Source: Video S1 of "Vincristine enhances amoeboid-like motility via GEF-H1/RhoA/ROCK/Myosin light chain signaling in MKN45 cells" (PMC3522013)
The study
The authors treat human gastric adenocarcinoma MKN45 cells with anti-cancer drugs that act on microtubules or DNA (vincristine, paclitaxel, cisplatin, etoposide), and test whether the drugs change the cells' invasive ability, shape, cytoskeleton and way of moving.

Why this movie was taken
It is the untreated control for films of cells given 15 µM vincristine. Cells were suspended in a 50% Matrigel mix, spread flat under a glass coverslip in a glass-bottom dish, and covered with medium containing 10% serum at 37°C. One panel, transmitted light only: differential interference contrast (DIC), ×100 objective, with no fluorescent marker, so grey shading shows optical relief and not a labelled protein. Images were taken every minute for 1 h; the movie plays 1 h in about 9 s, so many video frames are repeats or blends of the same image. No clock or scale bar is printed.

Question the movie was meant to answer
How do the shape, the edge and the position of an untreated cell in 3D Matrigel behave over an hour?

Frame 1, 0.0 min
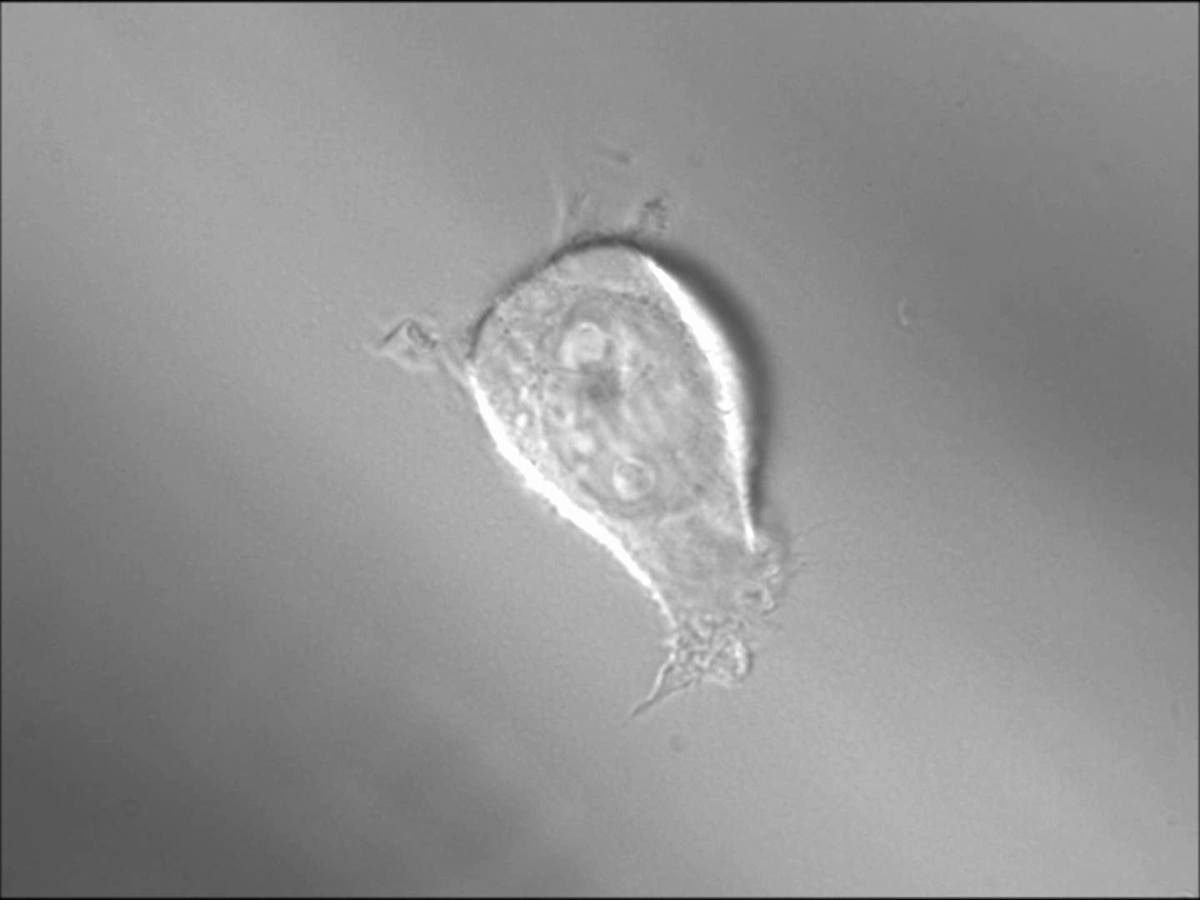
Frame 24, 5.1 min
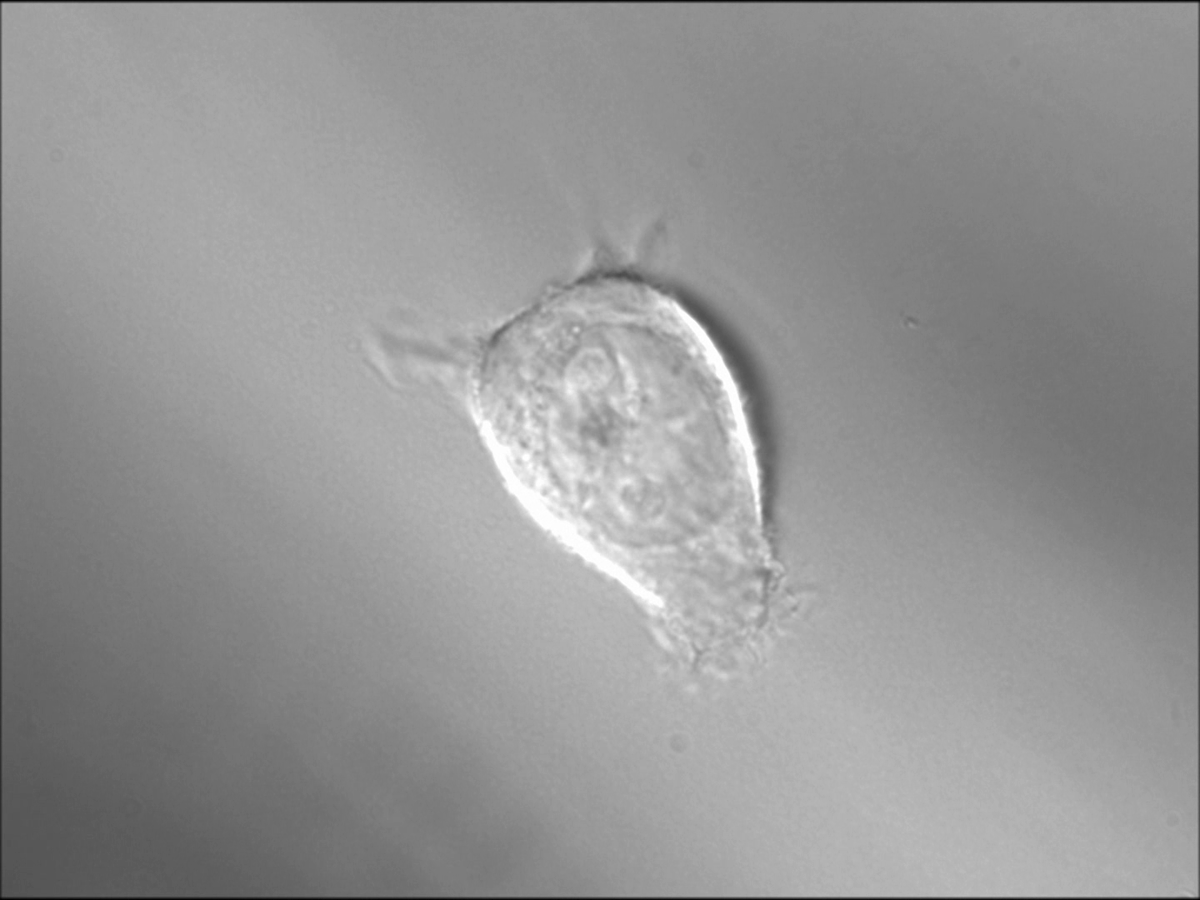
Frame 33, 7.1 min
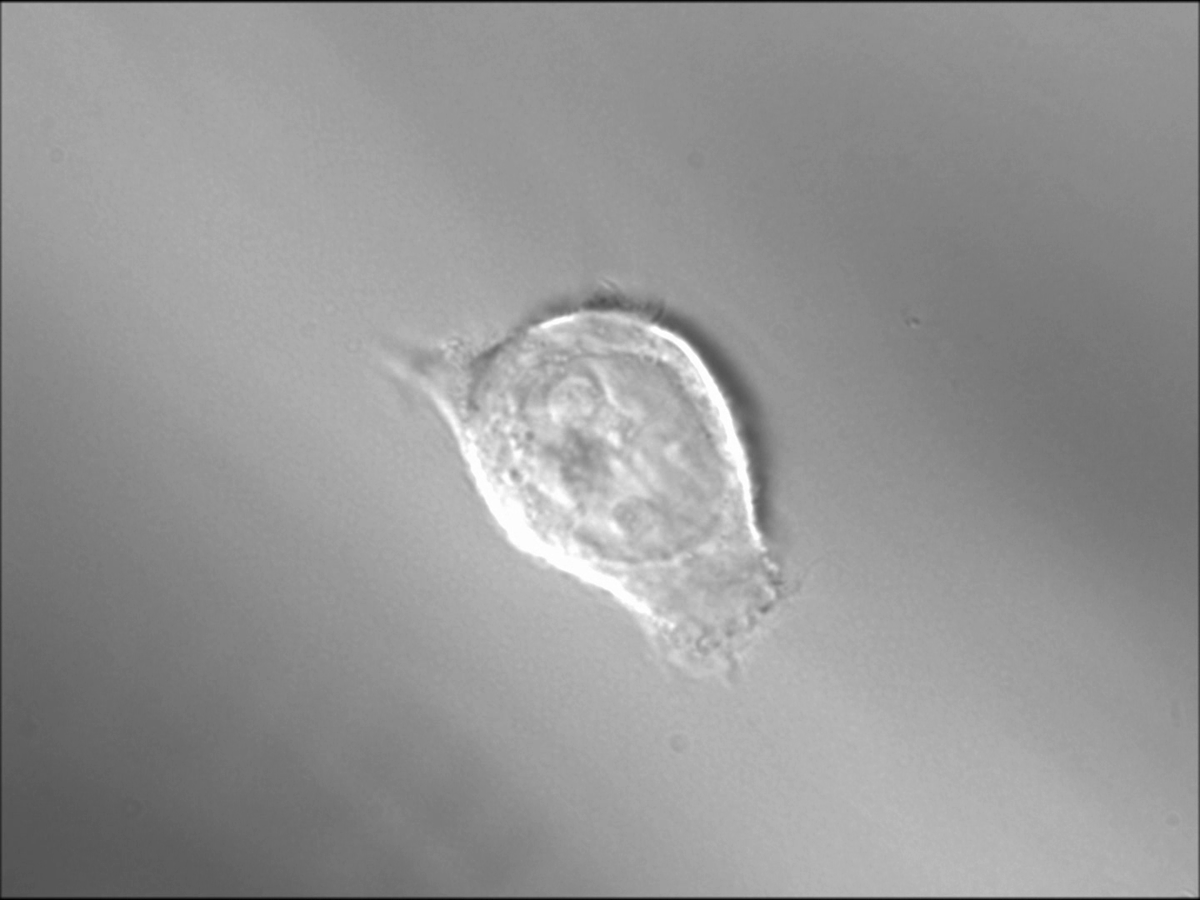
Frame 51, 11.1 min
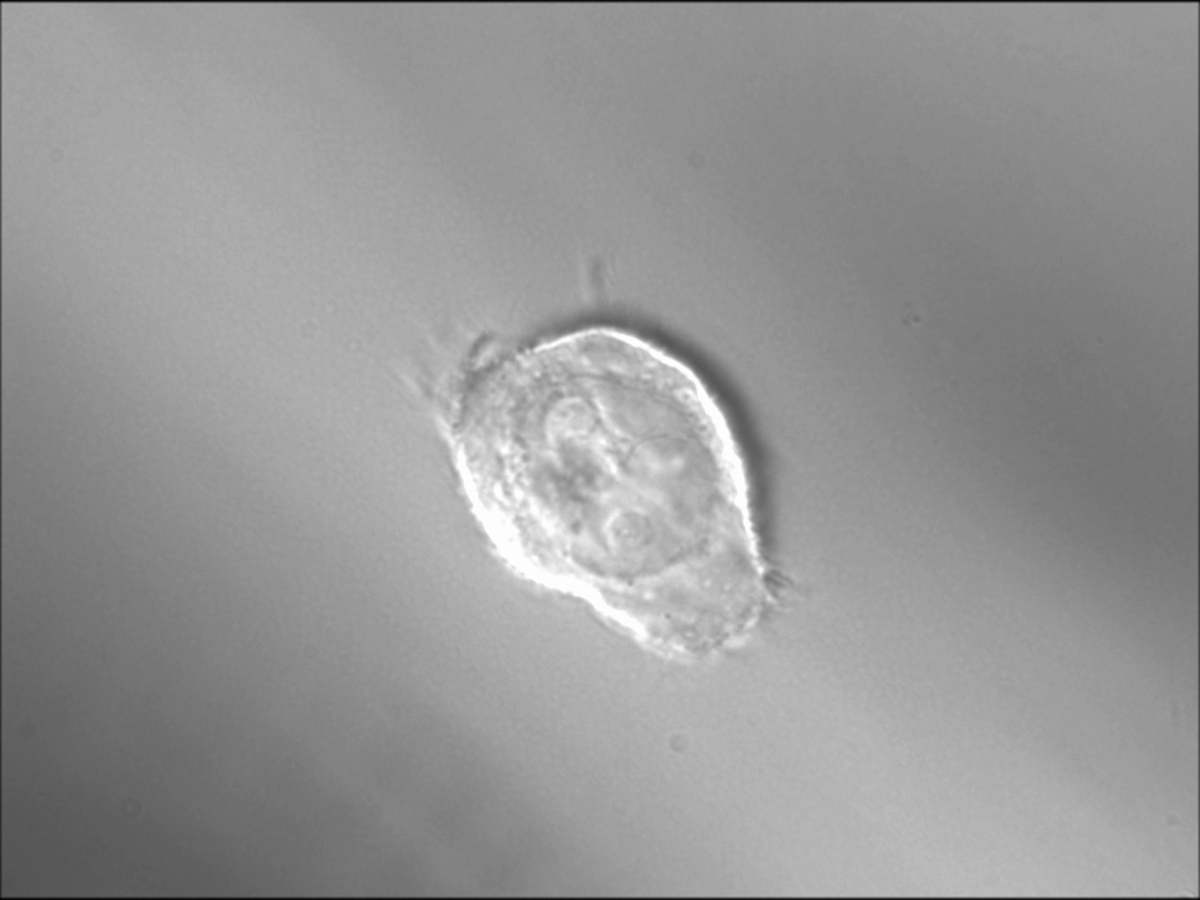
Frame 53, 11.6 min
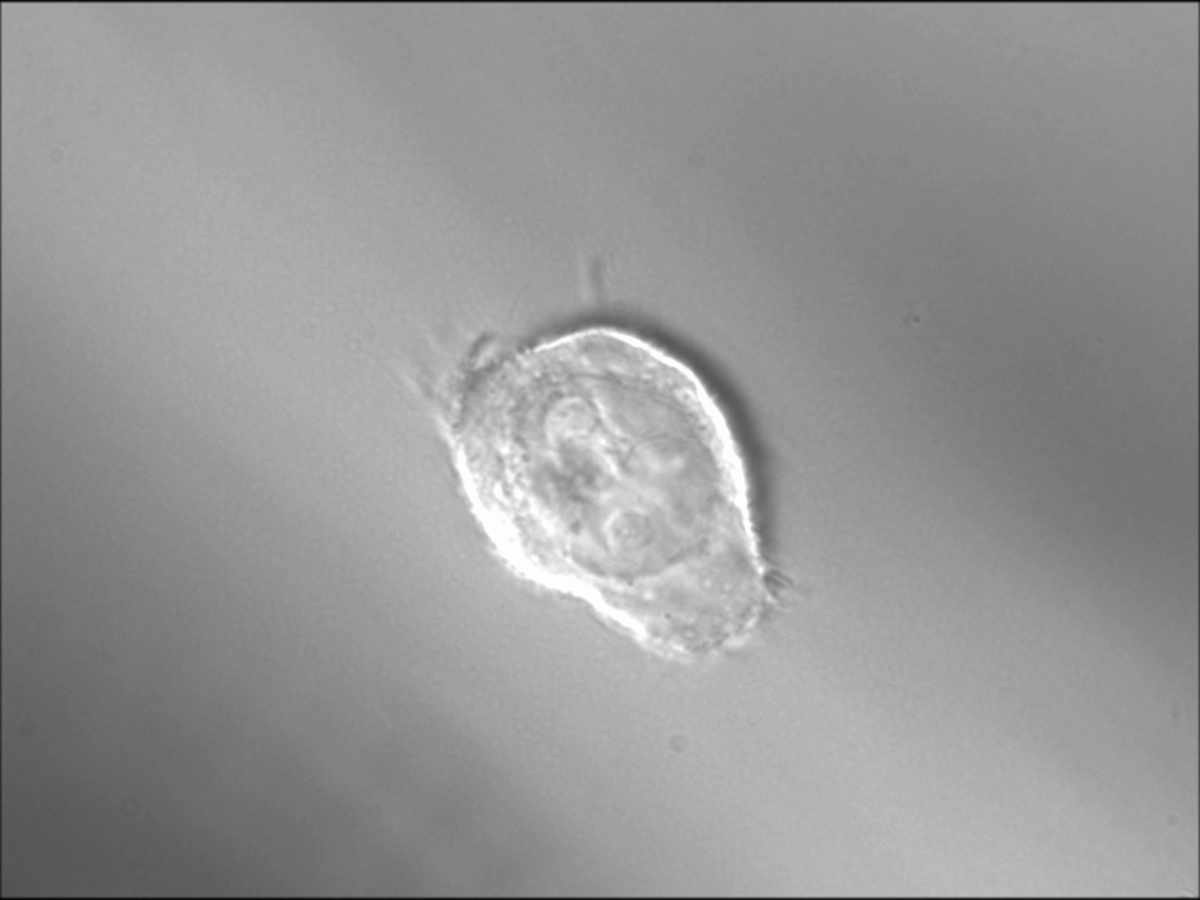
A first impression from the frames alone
A persistent dark pit with radiating texture sits over the nucleus and travels with it. Seen: a dark, unsharp patch lies beside the rear nucleolus at 0.0 min. It is found again in most in-focus images (5.1, 11.1, 22.0, 29.1, 39.1, 53.1 min) and keeps roughly the same place relative to the nucleoli while the nucleus travels about its own length. From about 29 min, and most clearly at 51-54 min, short dark streaks or granules seem to radiate from it. The notes never explain it. Inference: it could be a dent or tunnel in the nuclear envelope where a centrosome or Golgi region presses on the nucleus, or a point where envelope folds converge. Established: the centrosome is often held against the nucleus and organises radial microtubules. If this is a centrosomal site, it would show directly where vincristine acts in this cell. DIC cannot separate an object above the nucleus from one inside it.

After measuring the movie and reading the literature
A dark patch stays on the nucleus
In the one untreated stomach-cancer cell filmed, a dark patch, probably a dent where folds of the nuclear surface meet, stays with the nucleus for an hour while shifting around one nucleolus; the film cannot show whether it is really a dent or whether the centrosome sits in it.

A cancer cell's nucleus is often not a smooth egg: its envelope can fold inwards, and a fold may hold cytoskeleton or the centrosome. Is the dark spot over this untreated MKN45 nucleus such a place? The tests that would decide it, a z-stack and labels for envelope, centrosome and Golgi, cannot be run on this film. The cause is therefore untested, and everything below concerns one cell.

The spot itself is real. In 25 of 25 sampled images across the hour it ranks in the darkest 2% of the nucleus, and it follows the nucleus over about 220 pixels, while specks in the field stay put.

Two details of the first reading need correcting. First, the spot does not hold its place. It begins about 50 pixels in front of the rear nucleolus and ends 24-26 pixels from it, overlapping it; its bearing changes by about 90-110 degrees while the line between the nucleoli varies by only 16. A rigid turn in the image plane cannot do that; a roll, a different depth or true sliding could. Part of the shift comes at 11-13 minutes, with the film's largest image change. Second, the radiating pattern is not a measurable star: the score is unremarkable in all five windows, at best the 74th percentile, whereas clear injected stars are found. A faint star would be missed.

What the eye does see is lines meeting at the spot, one curving around the rear nucleolus and one from the left nuclear edge. Both survive averaging in two of four windows, 18-39 minutes; in the first eleven minutes the left one is unclear. They look like envelope folds.

One measurement goes against a cytoplasm-filled dent. The fine texture in the spot is less repeatable than the nucleoli, but also less repeatable than the cytoplasm site in four of four windows, and more stable than one nucleoplasm site in two of four. So its contents are unknown.

I favour a nuclear cleft (about 60%) over an organelle cluster outside an intact nucleus (22%) or a nucleolus or chromatin clump (15%). A centrosome or Golgi there is possible (about 20%) but unsupported by this film. The two vincristine films cannot help, and there is no second control.

The paper prints the spot in Fig. 2C without comment. Its fixed control nuclei show folds in both cells of Fig. 2A and a notch in one of Fig. 2B. Folds in tumour nuclei, contact with nucleoli and nearby centrosomes are already reviewed in PMC9243388. What remains new is one more example, in a live MKN45 cell.

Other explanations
1) Cytoplasmic organelle cluster (including centrosome or Golgi) above or below an undented nucleus, about 22%. For: granules and a ring-like dot at 9 min, sideways shift relative to nucleoli. Against: joining lines ending at it (2 of 4 averages); texture unlike the cytoplasm site. 2) Out-of-focus nucleolus or chromatin clump, about 15%. For: unsharp; nucleolar contrast depends on focus; texture stability near nucleoplasm. Against: the two nucleoli are round with rims and change between bright and dark, this patch is irregular and dark in 25 of 25; it shifts relative to both nucleoli, though a separate intranuclear body or a rolling nucleus could do so. 3) Dirt, camera or compression artefact, about 2%. Against: moves with the nucleus for 60 min, field specks do not. 4) Microtubule aster made visible, 1% or less: radial score unexceptional in 5 of 5 windows, with the limit that a faint star would be missed.

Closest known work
Nearest: PMC9243388 (opened, passages), a review of nuclear folds and nucleoplasmic reticulum: invaginations occur in many tumour-derived lines, are dynamic, associate with nucleoli, can hold cytoskeleton, and the centrosomal region of granulocytic cells lies close to major invaginations (citing Olins and Olins 2005). What is left as new is only the example: an hour of an unlabelled MKN45 nucleus in gel with such a patch shifting round a nucleolus. Others: PMC11647624 (opened, passages), vimentin gathers at the concavity of dysmorphic MDA-MB-231 nuclei; PMC7590159 (opened, passages), vimentin coaligns with grooves in 3T3 nuclei, and grooved nuclei are frequent in cancer; PMC10076026 (opened, passages), invaginations in MSCs with inhibited actomyosin as microtubules gather round the nucleus. PMC516025 (title/abstract only), cytoskeleton and lobulated HL-60 nuclei. No paper on live nuclear dents in MKN45 turned up in checks.

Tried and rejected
A first radial score gave low values at the pit (mean percentile 0.21); the disc's own edge biases it to tangential, so it was high-passed and tested with injected stars. In a check the injected star was too faint to be found (percentile 0.47-0.69), so that result is not used; a check replaces it. Automatic centring of the first montage was off and was replaced by chained template tracking. Depth from the 40-min focus change: failed, brightness and focus change together and no z-step is recorded. Fine-texture change as proof of mobile cytoplasm: dropped, because the cytoplasm site is more repeatable than the pit in all four windows. Vincristine S2 as a test of drug sensitivity: rejected, one cell, other focus, no before-drug image. No size in micrometres: the film has no scale.

